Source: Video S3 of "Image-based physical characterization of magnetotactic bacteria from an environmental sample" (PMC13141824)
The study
The authors collect magnetotactic bacteria (cells that make magnetic nanoparticles) from the Ogre River, Latvia, and test automated image analysis of a mixed sample that also holds non-magnetic bacteria. Cells were pulled from sediment and water with magnets; species are uncultured and unsorted.

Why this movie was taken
It is the velocimetry recording from day 2 after sampling (October 2023 expedition). In this method a magnetic field first gathers cells beside a capillary wall for several minutes, then the field is reversed and motion is filmed. The field is constant, 0.255 mT, along the x-axis. Single panel, unstained transmitted-light microscopy, 40x objective, greyscale. Blue dots lie on some objects in the first frame and not in the last; the caption does not explain them, but they are probably marks from the automatic detection and tracking software. Recordings were made at 20 to 100 frames per second; the rate for this movie is not stated, and there is no clock or scale bar.

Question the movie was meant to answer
How do the particles and cells in the sample move in a static magnetic field, in what directions and how fast, and do they differ by size?

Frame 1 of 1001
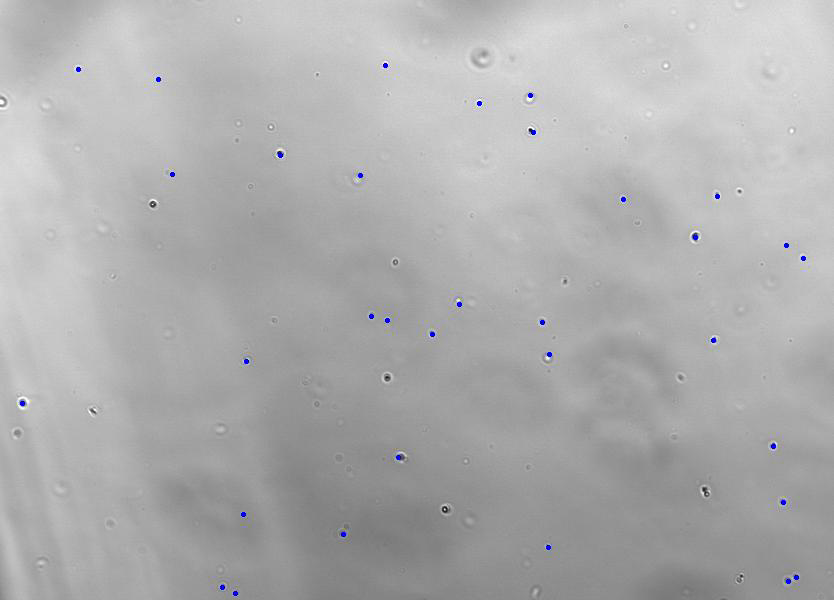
Magnetotactic bacteria build magnetosomes, membrane-bound magnetic nanocrystals, usually arranged in chains that act as a compass needle fixed inside the cell. A uniform field such as this 0.255 mT one, about five times Earth's, turns that needle but hardly pulls it, so travel along the field must come from flagella. In sediments, magnetotactic bacteria are known to combine this alignment with oxygen sensing, which reduces the search for low-oxygen water to roughly one dimension. Reversing the field should make live magnetic cells turn around and swim away from the wall where they gathered. Dead magnetic cells could align but not swim, while non-magnetic bacteria and debris should diffuse, drift or swim without a field-set direction. The recording tests who travels along the x-axis, how fast, and whether size matters.

At the start, the community is sparse and mixed: small compact bodies, mostly round, lie well apart, with a few doublets that could be dividing or attached cells. Sharp bodies and faint rings together show that the population occupies several depths. No dense band of cells is evident here. About thirty objects carry probable tracking marks, but a mark does not prove magnetism, and one still frame cannot reveal swimming or which cells hold magnetosomes.

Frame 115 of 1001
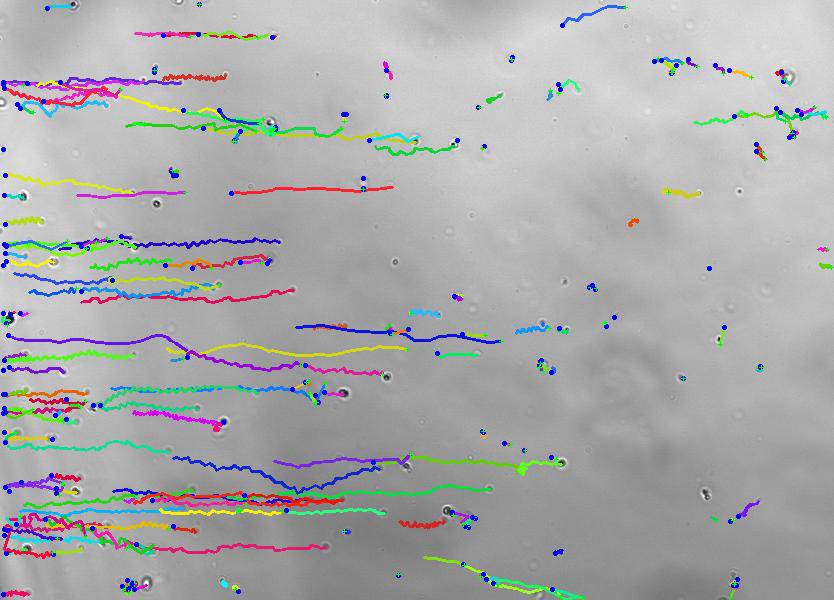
Magnetotactic cells are now swimming away from the wall where they gathered, which probably lies just beyond the left edge. Few enter at first, but from about frame 39 many stream in, their tracks nearly parallel to the field. Several round bodies in their midst stay almost still, so bulk flow is unlikely; flagella probably drive the cells while the magnetosome chain holds their heading.

Speed is not set by apparent size alone: two similarly large, dark cells differ more than twofold. The slower one traces a tight zigzag, consistent with helical swimming, in which flagella wobble or roll the body as it advances. It also passes a stationary rod and continues under a new track, so track segments overcount cells.

One early cell swims the opposite way along the same axis. It may have reversed polarity, be responding to oxygen, or be a non-magnetic swimmer. Bodies that only jitter are probably non-magnetic, dead or attached.

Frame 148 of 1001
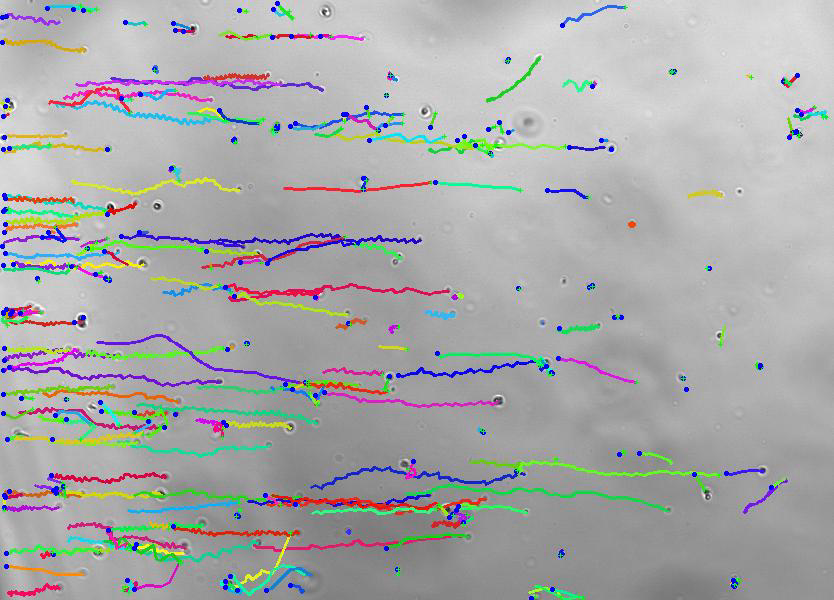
The magnetotactic population is now spreading out by swimming speed. A leading cell covers about a quarter of the field's width and reaches its far side, while a tightly zigzagging cell covers only about a twentieth. More cells keep entering from the wall side, so the release is prolonged; late arrivals probably include slower swimmers and cells that started farther away. Stationary bodies between the lanes hold their places, which again argues against flow carrying the swimmers.

One cell veers obliquely, then swings back along the field, as expected if magnetic torque corrects a heading disturbed by flagellar wobble or a collision. Large, dark cells again differ about twofold in speed, so flagellar thrust and body shape probably matter besides size. A cell moving diagonally holds no field heading and may be a non-magnetic swimmer. A large defocused body also advances quickly along the axis without a track, so the software probably misses some swimmers at other depths.

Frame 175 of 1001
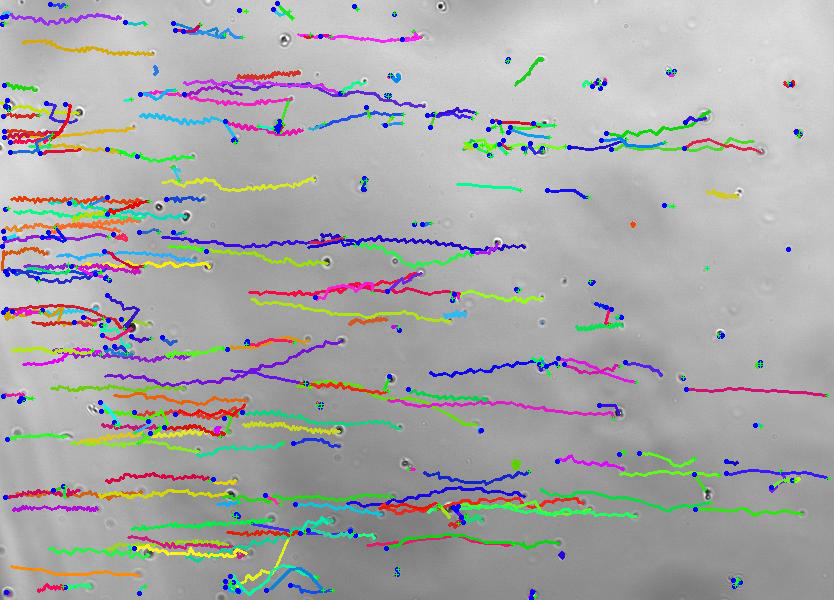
The magnetotactic population keeps sorting itself by speed: the leading cell leaves across the far side, while the tightly zigzagging cell advances only about a seventeenth of the field's width. A large, dark cell ahead of it covers about a seventh along a smoother path. Persistent differences suggest stable traits such as flagellar thrust, drag and the helical path, which can spend motion sideways, rather than brief pauses.

The fast defocused swimmer noted earlier crosses more than a fifth of the field and gains a track as it sharpens, which supports the idea that depth affects detection. Another cell, midway across, turns onto a slant while still advancing. The field sets its general direction, but wobble, a nearby surface or a close encounter may disturb its heading.

New cells still enter the upper half, but fewer appear at the lower wall side, so the gathered reserve there may be running down. Bodies that jitter in place still do not join the migration.

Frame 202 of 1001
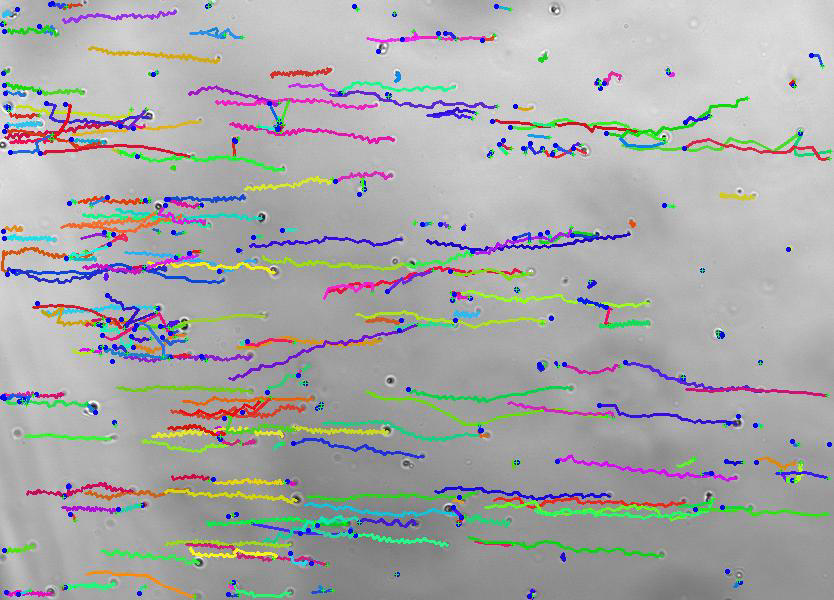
The magnetotactic cells keep a common heading while swimming at very different speeds. The fastest tracked cell near the far side covers about 70 pixels along a smooth path and leaves within about nine frames; the tightly zigzagging cell needs all 27 frames to cover about 50, nearly a fourfold gap. Helical motion probably costs that slow cell some forward progress.

Two slanting cells respond differently. The one midway across bends back toward the field axis, as magnetic torque should make it do. The other, near the upper far corner, keeps its slant, swells into broad rings and loses its track as it leaves the focal plane. It may be weakly magnetic, deflected, or a non-magnetic swimmer, so its true speed is underestimated in two dimensions.

A large, dark body near the wall side creeps forward through a tangle of short tracks, probably repeated re-identification. Fresh cells still enter at both upper and lower wall side, so the reserve is thinning but not exhausted.

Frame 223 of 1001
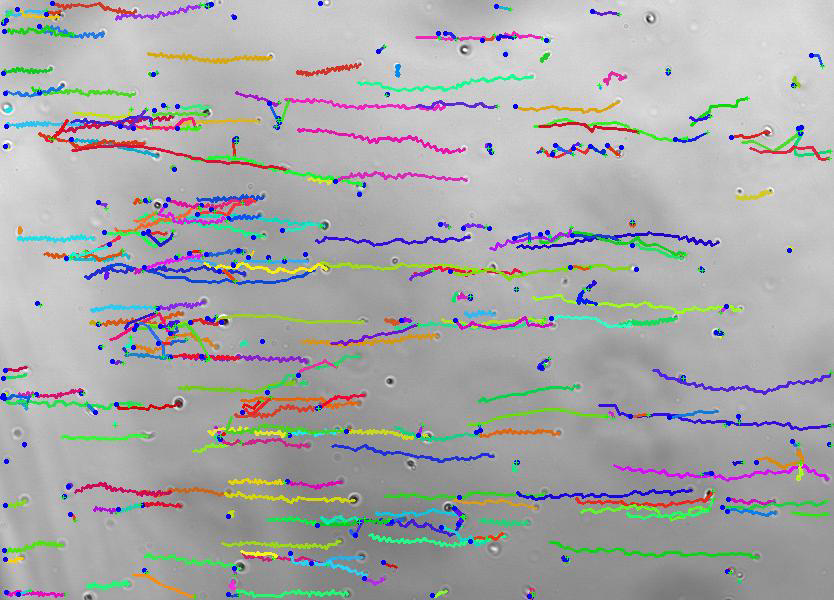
The magnetotactic cells keep cruising along the field, each at close to its own pace, which suggests that differences between swimmers, rather than brief bursts, account for most of the speed spread. Several smooth-tracked cells cover about a ninth of the field's width, while tightly zigzagging ones manage about half that or less. Two large, dark cells again differ about twofold, with the one near the wall side that sits in the tangle of tracks being the slower.

The cell that was slanting midway across now travels almost parallel to the field, consistent with magnetic torque restoring its heading. Two rounded, ringed bodies near the top also cross about a tenth of the field with little or no tracking. They match the faster tracked cells, so automatic counts may omit some fast swimmers.

Tracks are pulling away from the wall side with fewer replacements, especially at mid-height, so the gathered reserve is probably dwindling. Isolated bodies nearby stay in place, again arguing against flow.

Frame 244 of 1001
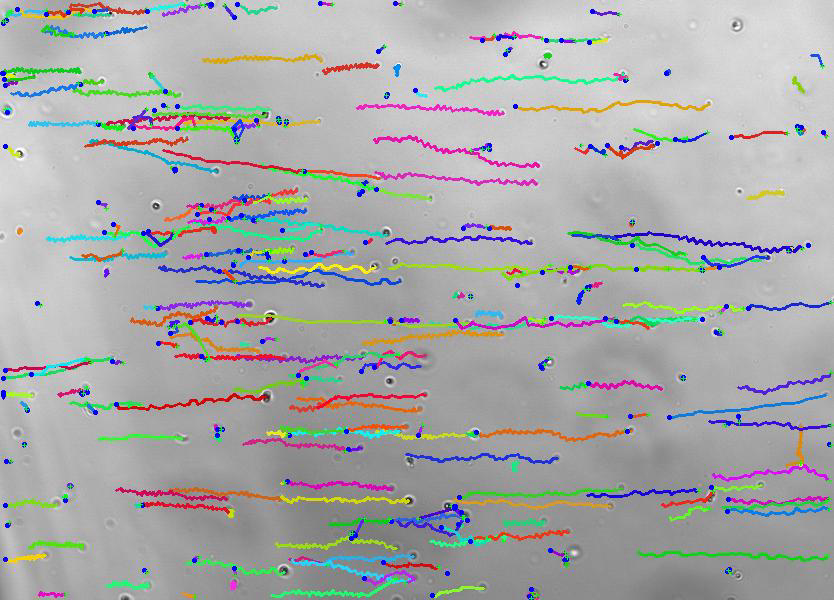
The magnetotactic cells keep swimming along the field, and neighbours now show most clearly that speed belongs to the individual cell. One starts slightly behind a cell in an adjacent lane, draws level about halfway through the interval and finishes ahead, covering roughly 90 pixels against 54. Both are in similar focus, so a shared current or oxygen level would hardly separate them; flagellar thrust, drag or helical pitch probably does. This is stronger evidence against flow than the stationary bodies, which could simply be stuck to the glass.

The two large, dark cells hold their ratio, about 95 against 52 pixels, while a paler cell on the wall side manages only about 36. Size by eye still predicts speed poorly.

Three ringed swimmers cross 85 to 93 pixels largely untracked, so out-of-focus cells remain undercounted. Two fresh cells race in from the wall on nearly parallel paths, but the mid-height wall side is now almost empty: the release is tapering unevenly.

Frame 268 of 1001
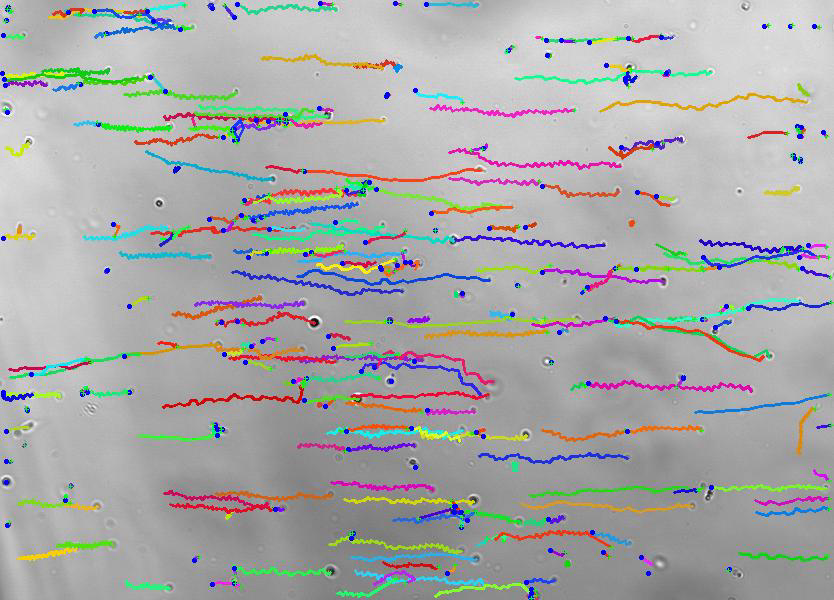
The magnetotactic cells mostly hold their lanes and speeds, but two swimmers veer sideways, showing that magnetic torque biases the heading without fixing it from moment to moment. A broadly ringed, out-of-focus cell near mid-field advances about 68 pixels while sidestepping about 30, most of it in a few frames. Another, toward the far side, makes a longer slant and may be starting to level out at the end. Both deviate the same way, yet nearby swimmers continue straight, so a shared current is unlikely. A surface, a close encounter or a change in flagellar thrust probably turned them; weak magnetism is also possible.

Each of these swimmers carries two tracks that bend together. My earlier point about undercounting therefore needs widening, because ringed cells can also be counted twice.

The two large, dark cells cover about 98 and 49 pixels, repeating their twofold gap even though the faster one's track breaks on the way. A few fresh cells still enter on the wall side, so release continues at a low rate.

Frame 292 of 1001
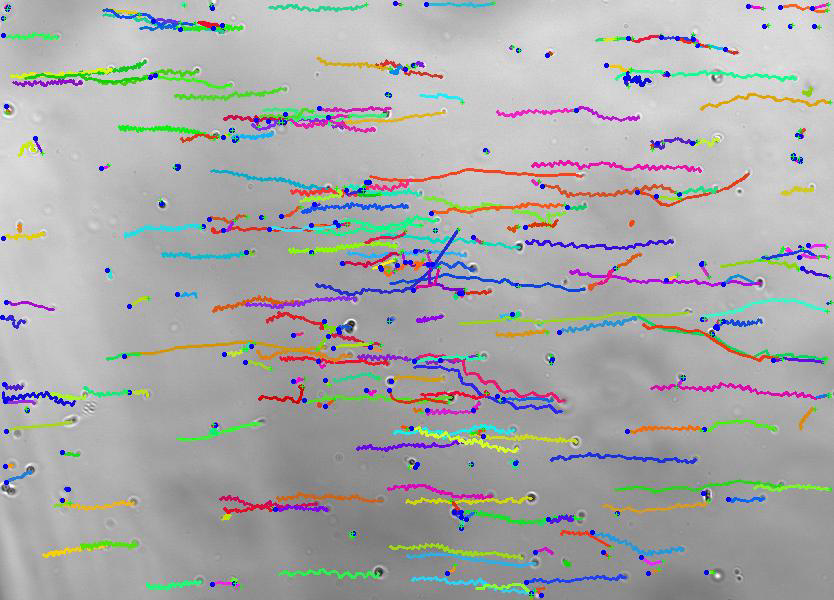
The magnetotactic cells that had veered sideways are realigning, which favours brief disturbance over lasting loss of magnetic steering. The broadly ringed swimmer sidesteps a little further, then runs almost level with the field, and the slanting cell toward the far side also flattens its path. A third cell, farther up on that side, turns obliquely the opposite way, so a shared current is an even poorer explanation.

The faster large, dark cell passes right beside a stationary body without slowing, covering about 101 pixels at a nearly even pace, so close passage alone need not deflect or brake a swimmer. Its slower counterpart manages only about 39 and looks two-lobed. It may be a dividing pair turning, or two bodies in contact, with added drag.

The long, straight diagonal that appears across mid-field within a few frames is probably a linking error, not a fast swimmer. Fresh cells still trickle in at the wall side.

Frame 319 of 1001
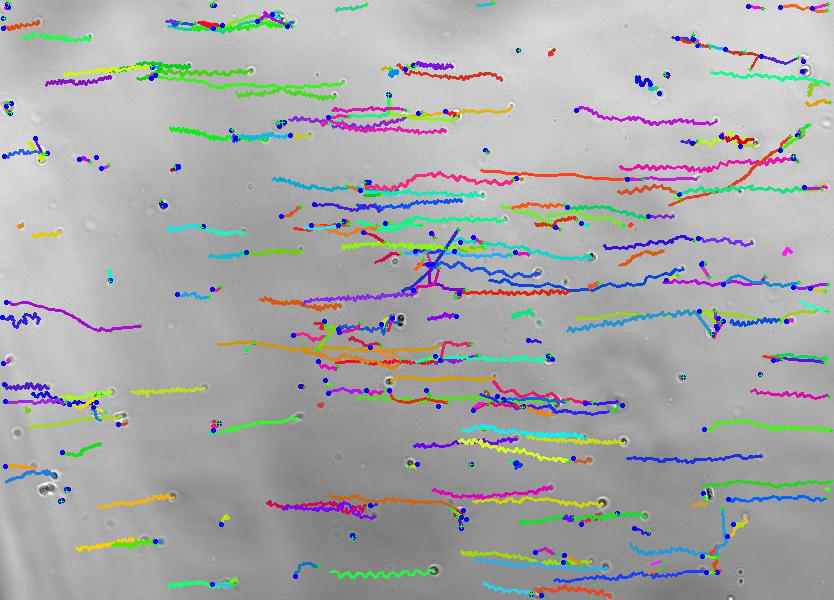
The magnetotactic cells keep swimming along the field, but magnetic steering holds some headings much better than others. A fresh swimmer on the wall side, following a smooth path, sidesteps about 20 pixels and levels out again while advancing about 95. The broadly ringed swimmer that had veered near mid-field also stays aligned. By contrast, the cell turning obliquely toward the far upper corner climbs more steeply, to nearly 40 degrees. My suggestion that these turns are brief therefore does not fit all of them: this cell may be weakly magnetic, non-magnetic or following a surface.

Near the upper wall side, one cell starts about 58 pixels behind a neighbour and finishes level or just ahead, covering about 118 against 54. This second overtaking case strengthens the view that propulsion and drag differ between individuals.

A large, multi-lobed body also advances about 40 pixels from the lower wall side, possibly attached or dividing cells moving together. A few single cells still enter, so release continues slowly.

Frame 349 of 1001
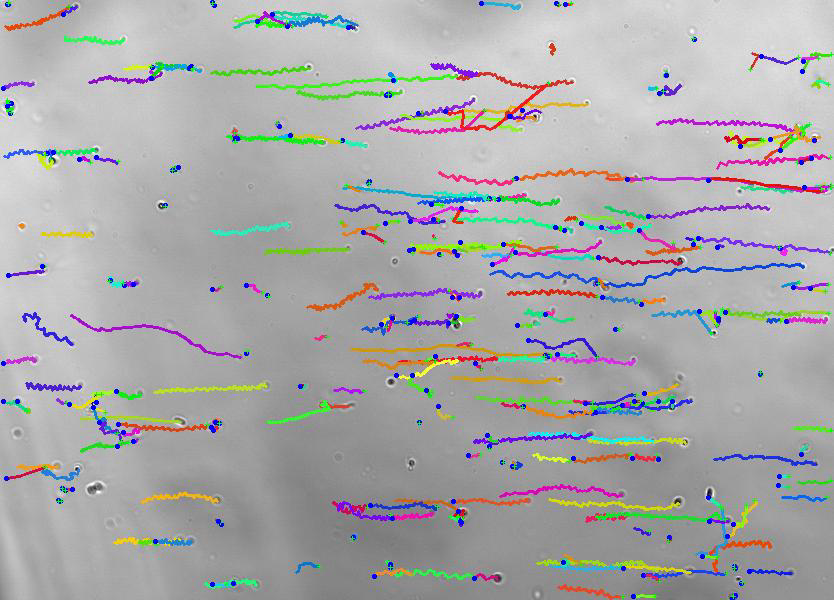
The magnetotactic cells still migrate along the field, but individual headings wander around it. The smooth-tracked wall-side swimmer that seemed realigned veers the same way again, sidestepping about 30 pixels while advancing about 113, then nearly levels out. My earlier reading of recovery was premature: it may follow a broad undulation, with magnetic torque repeatedly opposing uneven flagellar thrust. A zigzagging neighbour also drifts that way, about 27 pixels, so a local current is possible for this pair. However, another zigzagging cell nearer mid-field turns the opposite way, arguing against a shared sideways flow.

The upper-lane cell that had just caught its neighbour now leads by about 60 pixels, covering roughly 123 against 64, further support for individual differences in propulsion or drag. The slower large, dark, two-lobed body advances about 62 pixels steadily, while the multi-lobed body manages about 50, so any attached or dividing cells still move as units. A few fresh cells keep entering.

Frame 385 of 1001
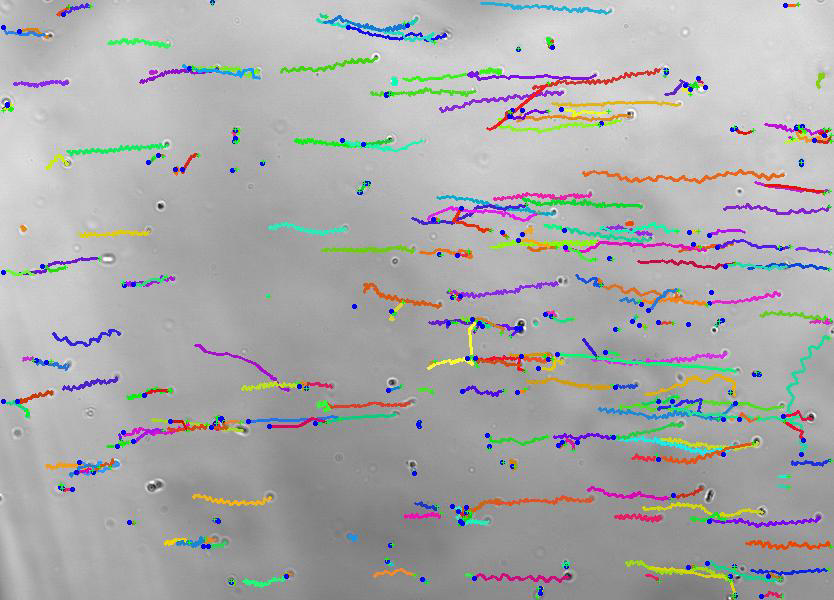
The magnetotactic cells keep to the field axis, while one motile neighbour on the far side clearly does not. This ringed swimmer climbs about 125 pixels across the field but gains only about 25 along it, first backing slightly against the migration, then going obliquely with it. Its pace rivals that of fast migrants and its path zigzags, so its flagella are probably working without firm magnetic steering. It may be non-magnetic, or weakly magnetic and turning slowly. Nearby cells hold their lanes, so a crosswise current is unlikely.

The upper-lane overtaker covers about 149 pixels against its neighbour's 80, keeping the same speed ratio. A large, dark cell passes a nearly stationary two-lobed body without slowing. The multi-lobed body still advances steadily, at about 64 pixels.

The smooth-tracked swimmer meets a zigzagging cell's path and its track ends, so the broad undulation I suggested remains untested. On the wall side, an elongated new arrival travels along its long axis, and only a few others follow.

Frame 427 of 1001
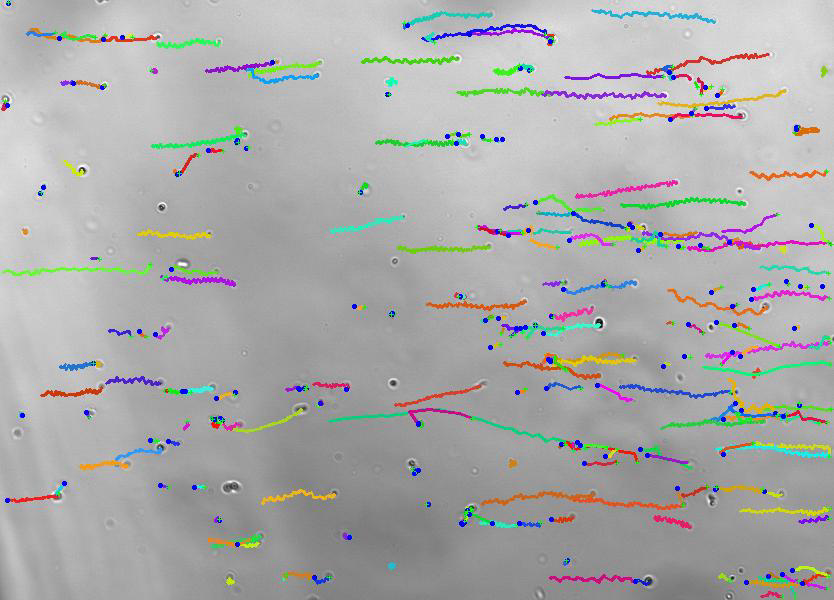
The magnetotactic cells still travel along the field, but the migration as a whole has slowed, because the fastest swimmers have already crossed and left. Around frame 110 more than half of the migrants were quick enough to cross the field in about 280 frames; now almost none are. One exception is a smooth-tracked mid-field swimmer that advances about a third of the field's width, if its broken track segments belong to one cell. The slower dark two-lobed body, the multi-lobed body and the elongated arrival each cover only about a tenth. Extra drag may slow these larger bodies, but size is not decisive: a small upper wall-side cell covers twice the distance of the one ahead, halving the gap.

The fast swimmer also slants sideways while a neighbour slants the opposite way, so a shared crosswise flow cannot explain both. Uneven flagellar thrust or surface contact may compete with magnetic torque.

The steep climber has left the far side, leaving its magnetic status unresolved. A few fresh cells enter at the wall side, while bodies between the lanes stay put.

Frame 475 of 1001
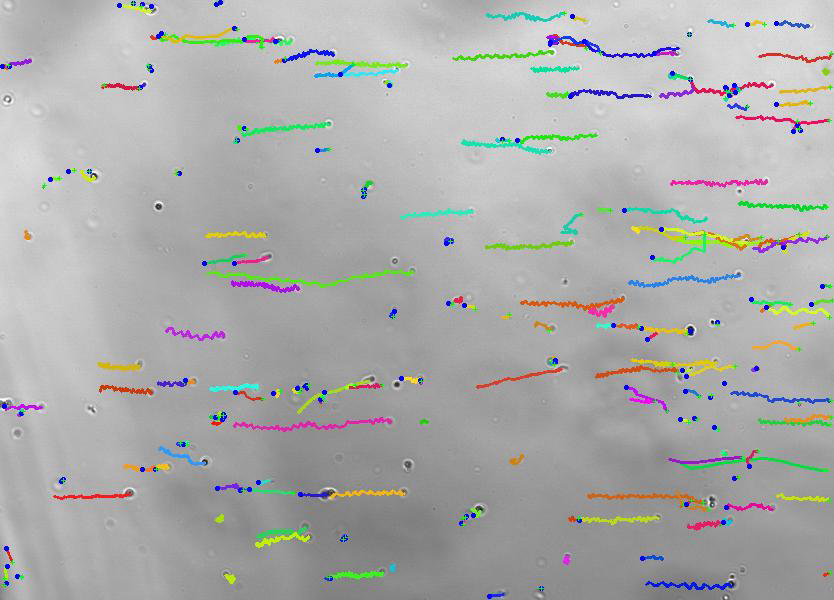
The magnetotactic cells again show neighbours with very different speeds. A smooth-tracked wall-side cell starts just behind a zigzagging neighbour in the adjacent lane, overtakes it and covers about a fifth of the field's width at a nearly even pace, against about a fourteenth. The multi-lobed body covers about a ninth, outpacing that small zigzagging cell, so large bodies are not always the slow ones. The zigzagger may lose propulsion to wobble, but a slow cell wobbling at the same rate would draw tighter turns anyway, so the zigzag alone does not show what slows it.

The fast smooth swimmer sags slightly, then curves back. The one farther ahead also bends one way and then the other before leaving. This supports the broad undulation I left untested, probably uneven thrust opposed by magnetic torque. Another smooth cell, near mid-field, keeps a slant of roughly 12 degrees, so restoration is not universal.

Few fresh cells enter, so the wall side is thinning, while the far side stays well populated by slower cells that are only now arriving. The fast front has passed, and slower swimmers increasingly make up what remains.

